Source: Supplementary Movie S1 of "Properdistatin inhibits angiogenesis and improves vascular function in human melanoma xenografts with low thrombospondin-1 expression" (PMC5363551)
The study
The authors grow human melanoma xenografts in dorsal skin-fold window chambers in adult female BALB/c nu/nu mice, and test what properdistatin, a peptide derived from the thrombospondin-1 domain of properdin, does to the form and function of the tumor vessels. Mice received 80 mg/kg/day properdistatin or vehicle by intraperitoneal injection for four days, started after the tumors were vascularized.

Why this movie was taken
It is a first-pass imaging recording of vascular function. Left: an untreated R-18 tumor; right: a properdistatin-treated R-18 tumor. The anaesthetised mice received a tail-vein bolus of 155 kDa TRITC-labeled dextran; the grey-scale signal is its fluorescence, showing where labeled plasma is. Fluorescence microscope, ×2 objective, recorded at 22.3 frames per second; no clock is printed and the playback rate is not stated. The scale bars are unlabeled; they are probably 1 mm, as in the paper's figure made from these movies. The black outline is not explained.

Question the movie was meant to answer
How does the bolus move through the vascular network over time in each tumor, and does its passage differ between the two?

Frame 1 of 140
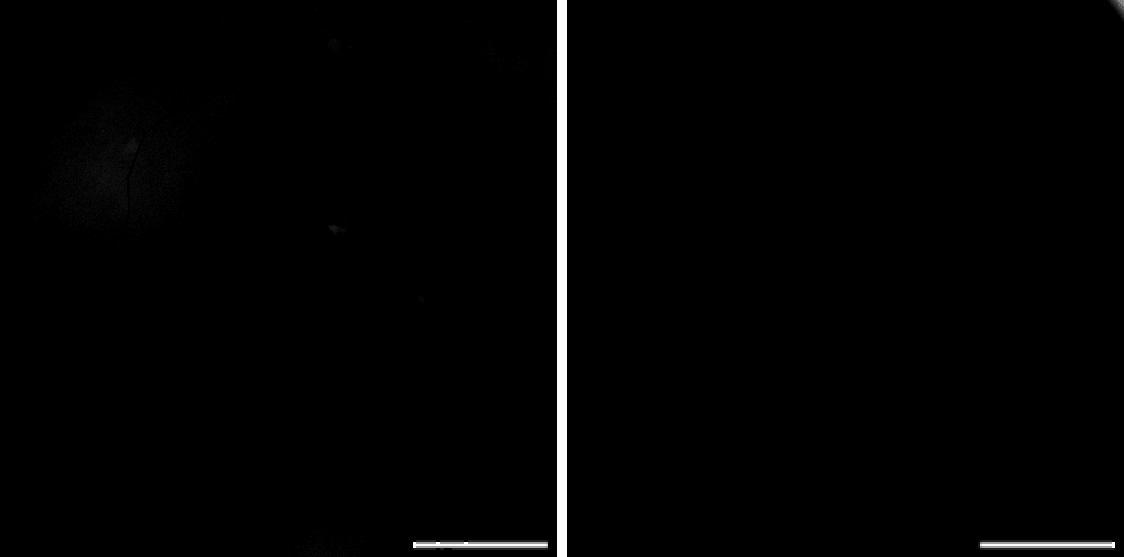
Each window chamber holds a human melanoma living on mouse blood: host arterioles in the skin feed a network of vessels induced by the tumor, which drains into host venules. A tail-vein bolus must pass through the right heart, lungs and left heart before it reaches this skin, so supplying arteries should fill first, then the tumor microvessels, then the veins. Dextran of 155 kDa is large enough to remain mostly in plasma during a first pass, so the signal will report plasma arrival and transit rather than tissue uptake. Tumor networks are typically tortuous and irregularly branched, which raises resistance and makes transit slow and uneven. Thrombospondin-1 repeats restrain angiogenic endothelium in other systems, partly through CD36 (PMC3393734); the test here is whether four days of properdistatin has changed how blood crosses an already established network.

At this moment neither network carries detectable labeled plasma: no vessel stands out in either tumor, so the bolus has probably not arrived. The untreated tissue shows only a diffuse haze and a few faint specks without vessel form, probably autofluorescence or background light, and the treated tissue is dark. This darkness is the pre-bolus baseline; it does not show that vessels are absent or unperfused.

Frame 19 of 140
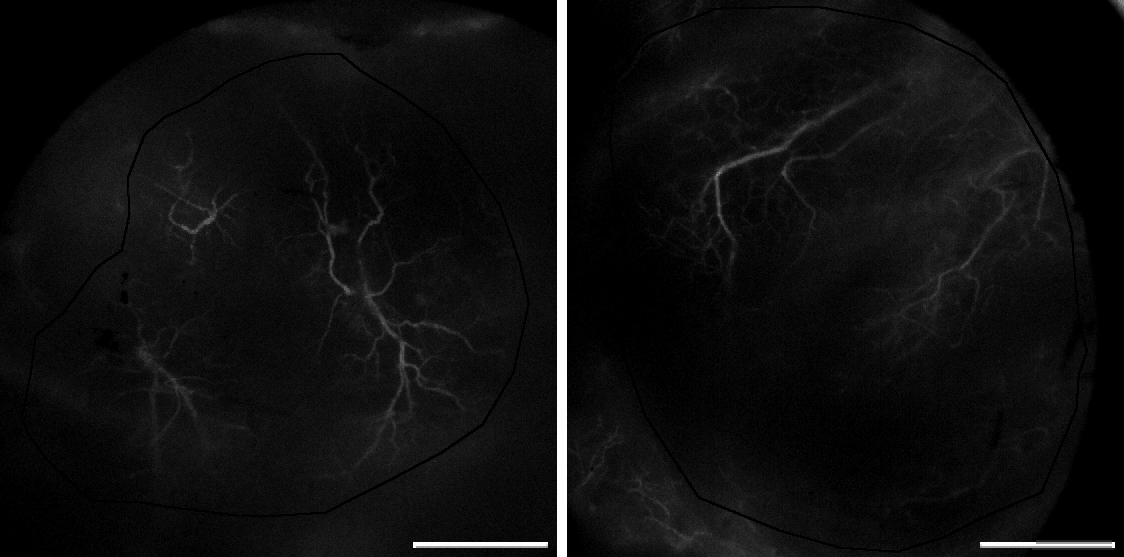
The bolus has reached both tumors and is filling the arterial side first. In each, a few trunks appear before their side branches, and finer twigs follow, the order expected when labeled plasma runs from feeding arterioles into smaller vessels. The untreated tumor fills through three separate trees. The largest lights up first in the tumor's interior and then extends toward both the upper and lower margins, so it is probably fed from deeper skin rather than from the edge. The treated tumor fills through long trunks from its upper and lateral margin, ending in fine brushes, while vessels outside the outline, probably the tumor border, fill too.

From first faint traces to branched trees takes about 0.4–0.5 s in both tumors if every recorded frame is shown. The background also rises, more likely from out-of-focus labeled plasma than leakage of so large a dextran this soon. Wide areas between the trees, and much of the lower treated tumor, remain unfilled, and no venous drainage is evident. Similar arrival says little about treatment, since the recordings may have been aligned.

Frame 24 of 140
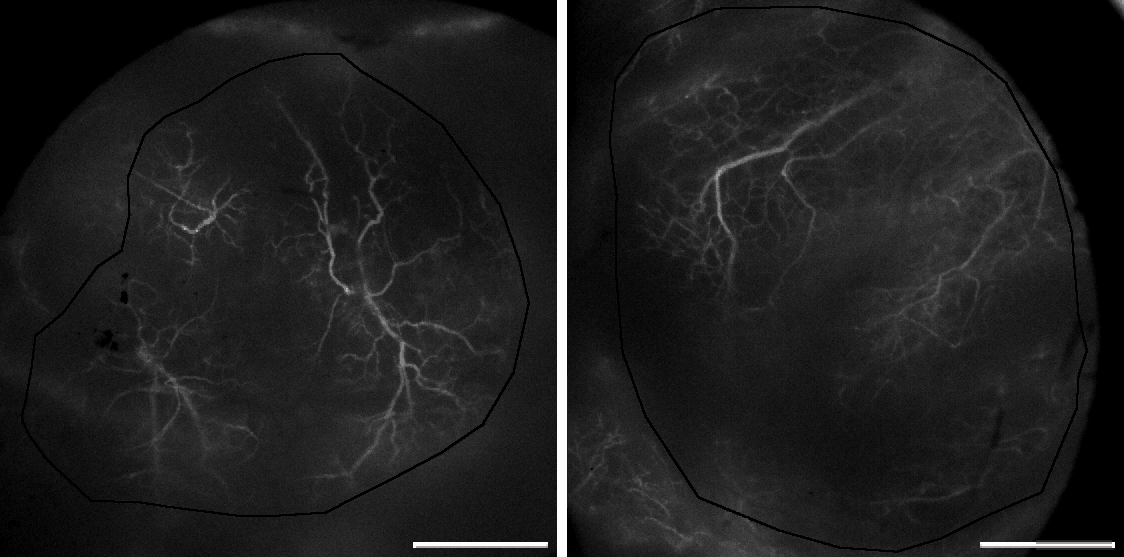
The feeding arterioles are still receiving more concentrated plasma and are passing it into their terminal branches, so the front now advances through small vessels. Over five frames, about 0.22 s if every recorded frame is shown, the main trunks of both tumors brighten strongly, a sign that the bolus is still rising in the arterial supply, while side twigs lengthen and multiply. In the untreated tumor, fine branches spread around all three trees and toward the border. In the treated tumor, the twigs around the upper trunks thicken into a dense mesh, and a separate small tree near the lower margin becomes clearer, probably through its own feeder.

Tissue between the vessels brightens in both, probably as plasma enters capillaries too fine or deep to resolve; leakage is still unlikely this early. The lower centre of the treated tumor stays poorly filled, which could mean late supply, few vessels or vessels out of focus. I see no convincing venous drainage, so neither tumor yet shows a complete transit, and their speeds cannot be compared.

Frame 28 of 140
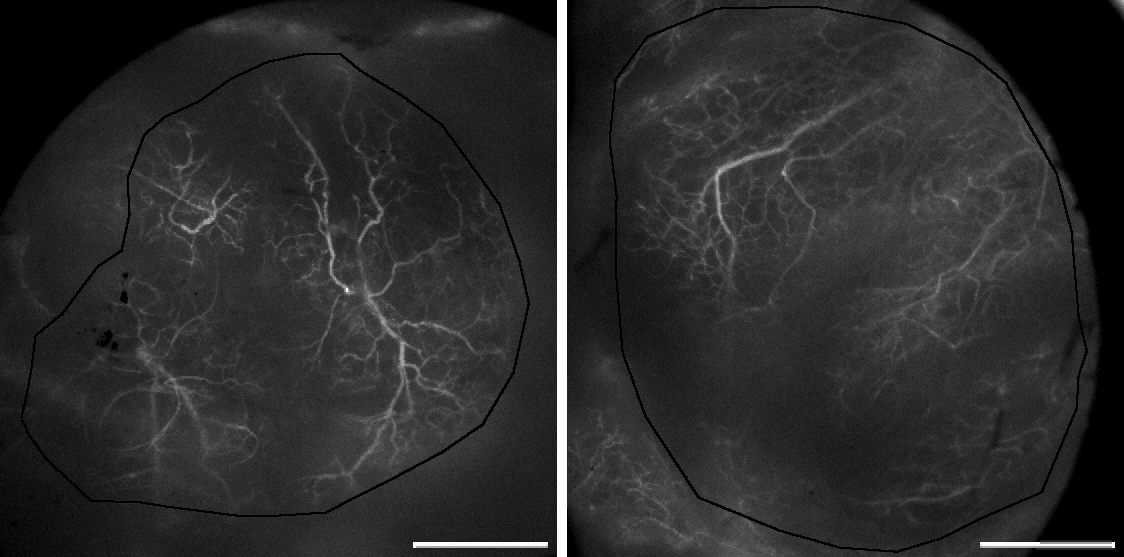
Plasma is still filling the microvascular bed from the arterial side. Over these four frames, about 0.18 s if every recorded frame is shown, the treated tumor's main upper trunk hardly gains on the tissue around it, while a short, kinked vessel and its neighbours near the lateral tree brighten steadily, becoming part of a mesh beside a trunk that was already filled. Faint twigs also begin to show near its lower border, so part of that poorly filled region is perfused, but late; its centre remains dark. In the untreated tumor, the trunks are still gaining as well, and fine loops and curved twigs become clearer around them, so its arterial supply may be running slightly later.

A bright point persists at the deep, interior end of one untreated trunk, from which that trunk filled toward the margin. It is probably where the feeder turns up from deeper skin and more plasma lies along the line of sight; a leak should spread. Venous drainage is still not identifiable.

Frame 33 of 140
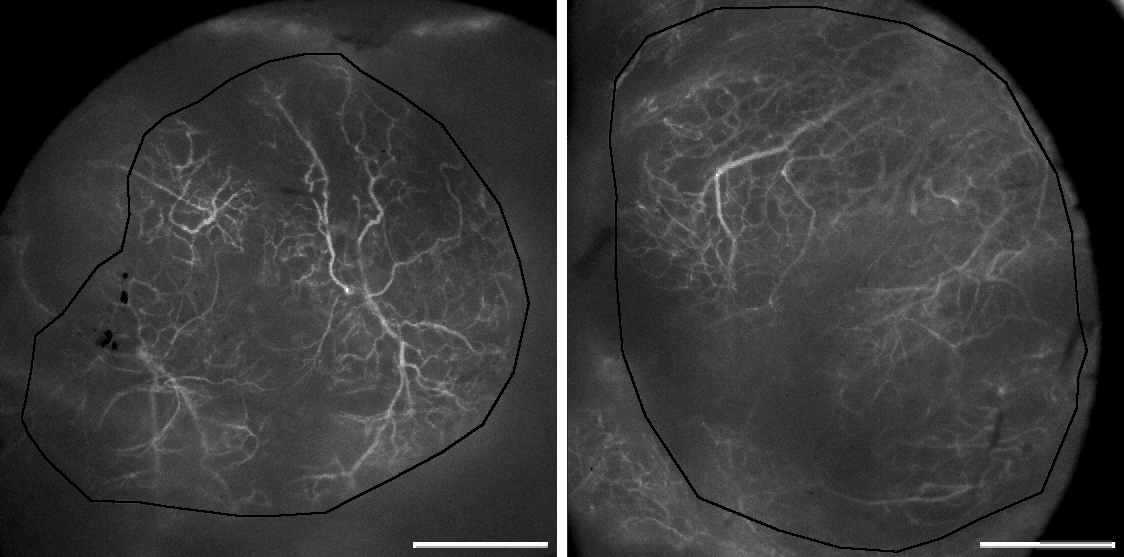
Labeled plasma is now being shared out from the arterial trunks into the microvascular bed. Over these five frames, about 0.22 s if every frame is shown, the trunks of both tumors still brighten, but the small vessels and tissue around them catch up faster. The treated tumor's upper trunk has stopped gaining on its surroundings, and the untreated trunks are gaining only slightly. That fits an arterial supply close to its peak concentration with downstream vessels still filling; nothing is washing out yet.

In the treated tumor, a cross-linked mesh emerges between the upper and lateral trees. Beside the lateral trunk, a broader, late-filling vessel gains signal and meets finer branches. It could be an early collecting venule or simply a slower arterial branch; flow direction is not resolved. The lower-margin network also fills further, but the dark centre remains.

In the untreated tumor, twigs around the small upper tree multiply and fine vessels fill between the larger trees. No draining vein is clearly filled in either tumor, so transit still cannot be compared.

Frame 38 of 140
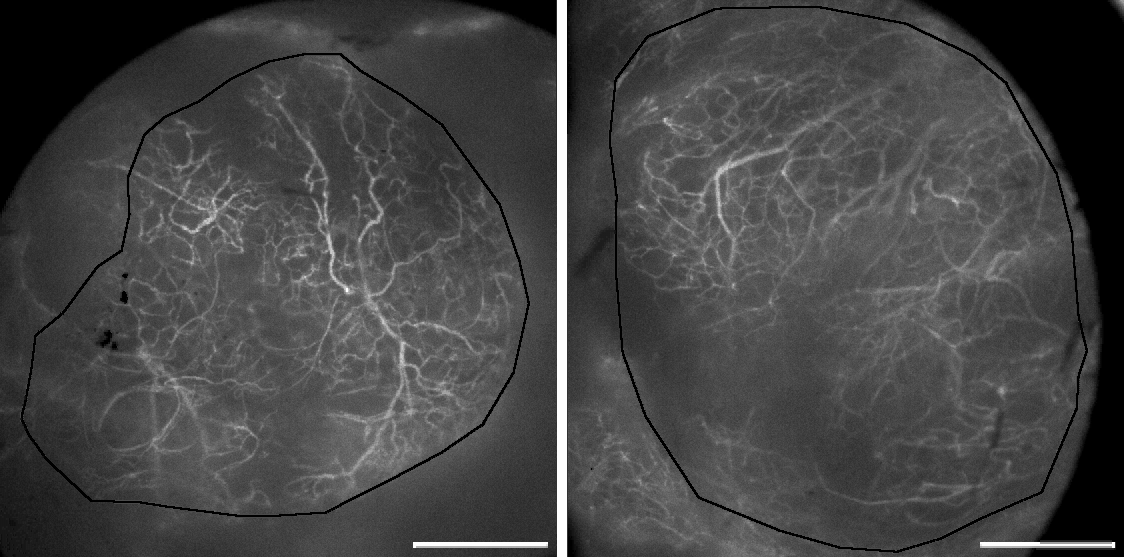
Labeled plasma has crossed much of the microvascular bed, and the treated tumor may now be starting to drain. Over about 0.22 s, if every recorded frame is shown, broad, soft-edged vessels between its upper and lateral trees go from faint streaks to a converging bundle. They fill after the nearby twigs and are wider than those twigs, as collecting venules should be. Deeper, late-supplied arterioles remain possible because flow direction is not resolved. The late-filling vessel by the lateral trunk also brightens, which slightly favors the venule reading. The upper trunk now stands out less from its mesh, consistent with an arterial peak being reached or passed.

In the untreated tumor, fine, tortuous vessels fill between the trees and toward the margin while the main trunks change little, so the gain is still mostly microvascular. I see no equally clear late, broad vessel there. That hints at earlier drainage in the treated tumor, but the recordings' alignment is unknown. The treated tumor's lower centre still has few visible vessels.

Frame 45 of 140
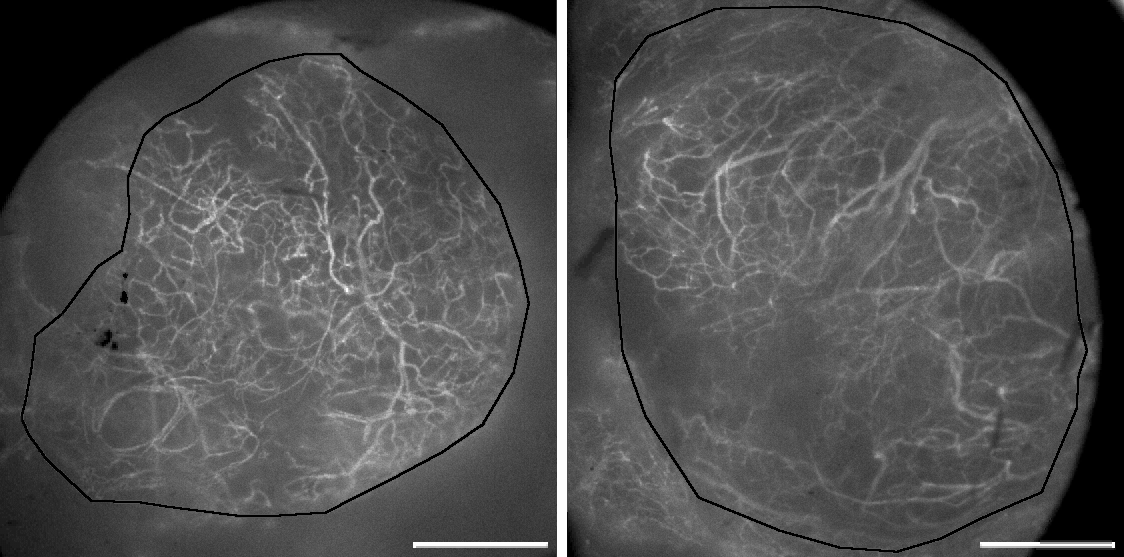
The treated tumor is now passing labeled plasma from its arterial to its venous side. Over about 0.31 s, if every recorded frame is shown, the main upper trunk starts to dim while the converging bundle beside it sharpens and becomes one of the tumor's brightest structures. This opposite change strengthens the venule reading: the bolus peak has probably left the feeder, and branches joining into a wider vessel toward the upper margin are collecting plasma from the mesh. A broad, kinked vessel toward the lower lateral margin also fills late and may be another drain. The lower centre remains poorly filled.

In the untreated tumor, small, tortuous vessels link the separate trees into a nearly continuous mesh. The larger trunks are not yet losing signal, but they stand out less as the mesh around them fills, so the arterial input is probably near or just past its peak. Faint late vessels near the lower margin and in the centre are the first candidates for drainage, but none is yet as distinct as the treated bundle. This is consistent with slower transit, but deep or out-of-field drainage could look the same.

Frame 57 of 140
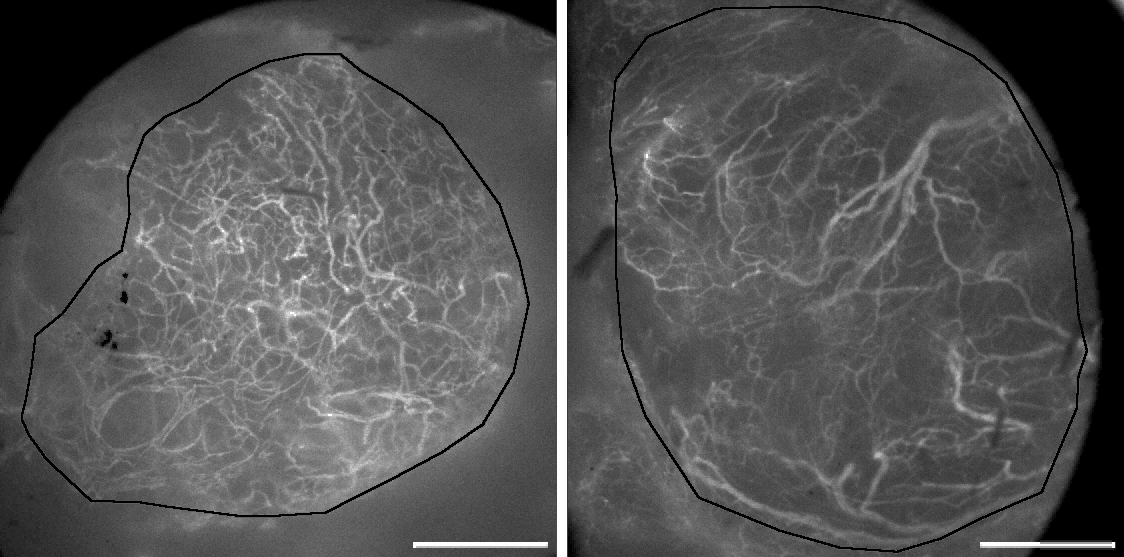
The treated tumor is now in its venous phase: labeled plasma is leaving the arterial bed and gathering in drains at several places. Over about 0.54 s, if every recorded frame is shown, its upper feeder and surrounding mesh fade steadily, while the converging bundle fills along its length, joining tributaries from the mesh to a wide trunk that reaches the upper lateral margin. The kinked lower lateral vessel also brightens, and broad vessels along the lower border fill late, probably as further collecting veins. Fine vessels now show faintly in the lower centre, so much of that region was supplied late rather than lacking vessels.

The untreated tumor is also beginning to drain. Its arterial trunks lose prominence in a dense mesh of tortuous vessels, and broader vessels that were dark until now emerge: a central junction, a branched vessel to its side, a pair of segments near the lower margin, and a wide trunk toward the upper margin that runs beside an early artery. Filling this late and this wide, they are probably collecting venules. They are still only partly filled while the treated bundle is near its brightest, so transit here looks slower, though depth could contribute.

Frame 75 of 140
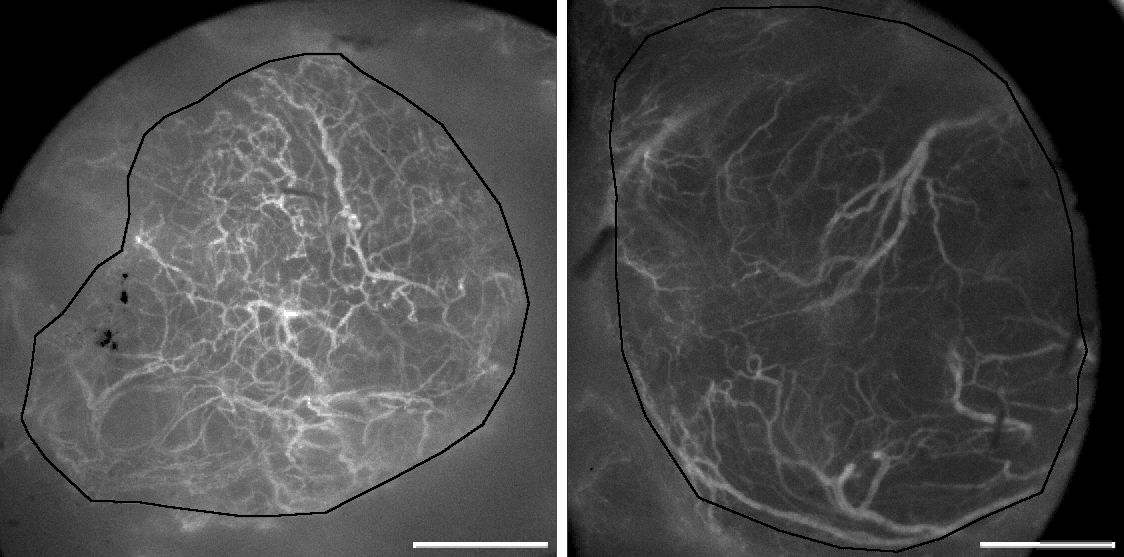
The untreated tumor is now in full venous filling, while the treated one is already clearing its microvessels. Over about 0.81 s, if every recorded frame is shown, the untreated tumor's fine mesh fades, especially on one flank, and its collecting venules brighten strongly: the trunk toward the upper margin, the central junction and, later than these, branches converging near the lower margin. The network therefore empties into several drains that fill one after another, as expected if path lengths or resistances differ within it.

In the treated tumor, the arterial twigs and mesh keep fading, and the converging bundle has begun to dim although it still stands out. Small vessels from the late-supplied lower centre now join wide veins along the lower border, which hold their signal, and another broad vessel emerges at the upper margin on the side away from the bundle. The tissue haze falls as the microvessels clear, supporting out-of-focus plasma over leakage, since leaked dextran would linger.

The longer arterial-to-venous lag in the untreated tumor fits slower transit, but one pair of tumors cannot establish a treatment effect.

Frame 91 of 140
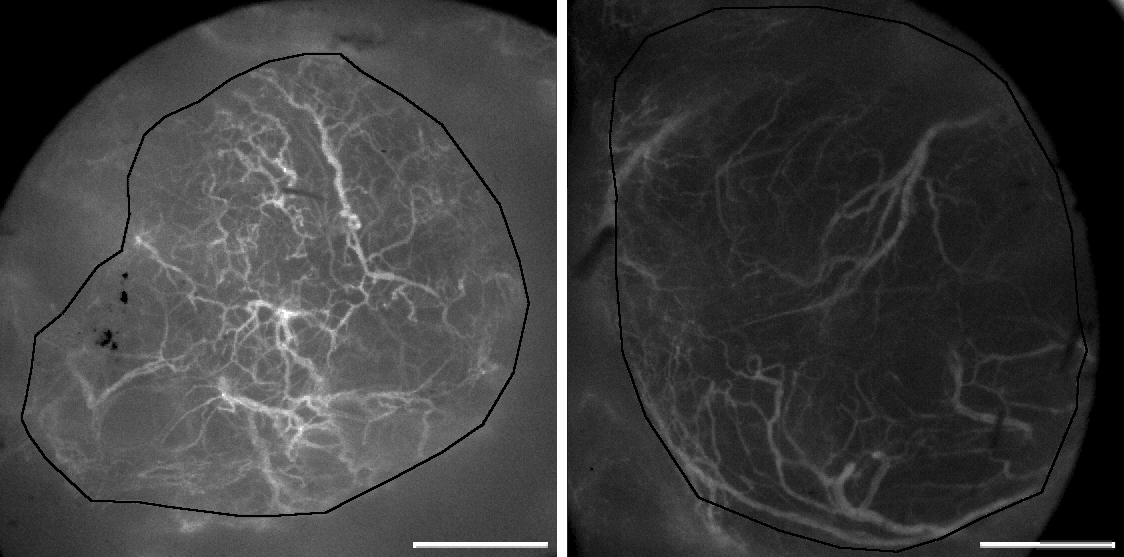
Both tumors are now washing out, but the treated one is emptying its veins while the untreated one is still delivering plasma into its own. Over about 0.72 s, if every recorded frame is shown, the treated tumor's converging bundle dims gradually along its length, so the bolus peak has probably left this drain. Its lower part lags: a vessel running down from a small loop stays distinct as its neighbours fade, and the border veins it heads toward also hold signal. Drainage there trails the upper region, as expected from its later supply.

In the untreated tumor, the fine mesh thins out further while the central junction and upper trunk stay bright, and a collector near the lower margin brightens and sharpens. Plasma is therefore still gathering from tortuous vessels into venules, supporting a longer, more spread-out transit. Remaining haze could be deep plasma or background; no spreading halo points to leakage. Different brightness between panels is not a measure of flow, because exposure and dose may differ.

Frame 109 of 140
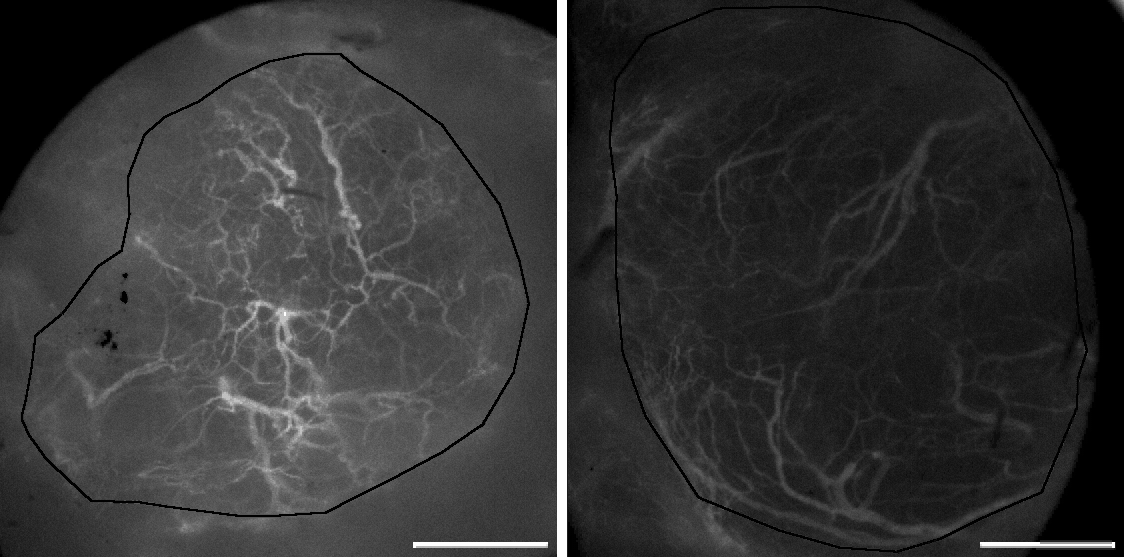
Both networks are still washing out, and the treated tumor may be receiving its first recirculated plasma. Over about 0.81 s, if every recorded frame is shown, its converging bundle and kinked lower lateral drain dim further, while the lower border vein stays among the brightest vessels, so the late-supplied region is still emptying. In its upper part, thin branching vessels that had faded become modestly clearer, including an arched trunk and its twigs. A second, diluted arrival through the arterial side would do this, and about 4 s after first filling is plausible for a mouse; clearing of the overlying haze could also contribute.

In the untreated tumor, fine tortuous vessels and haze fade, but the central junction, upper trunk and lower collectors lose signal only slowly. Its venules are probably now at or past their peak, still fed by slow paths. The falling haze again argues against marked leakage. Any recirculation would blur the late washout, making early arterial-to-venous lag the better comparison.

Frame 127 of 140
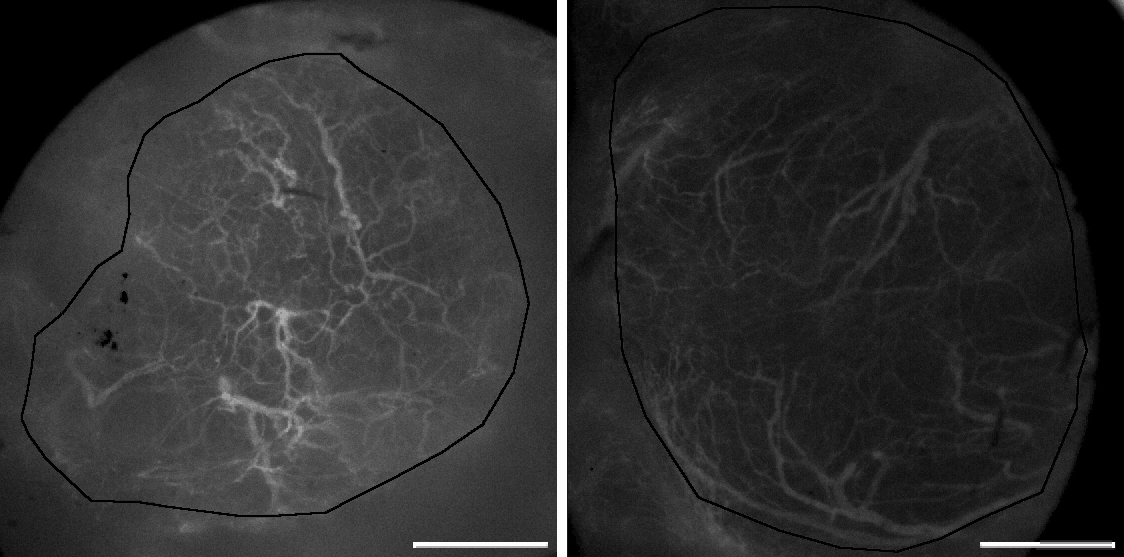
The untreated tumor's venules are now clearly past their peak: over about 0.81 s, if every recorded frame is shown, the central junction, upper trunk and lower collector all lose roughly a fifth of their signal, without a late rise. They still stand out from the thinning mesh, so slow paths are probably still delivering labeled plasma into them. Its arteries behave differently. The small upper tree and parts of the long trunk, which had nearly merged with the background, become faintly distinct again, because they hold their signal while the tissue around them clears. A diluted second arrival through the arterial side would do this, so this animal probably shows recirculation too.

In the treated tumor, the lower border veins and the vessel descending to them now fade, so even its late-supplied region is emptying. The upper arched trunk and its twigs hold the signal they had regained, and a fine branch beside the converging bundle becomes slightly clearer. Arterial and venous vessels are thus becoming more alike, which favors recirculated plasma over haze clearing alone, though the change is small. Dextran this large stays mostly in blood, so the signal should settle toward a mixed plateau rather than return to baseline.

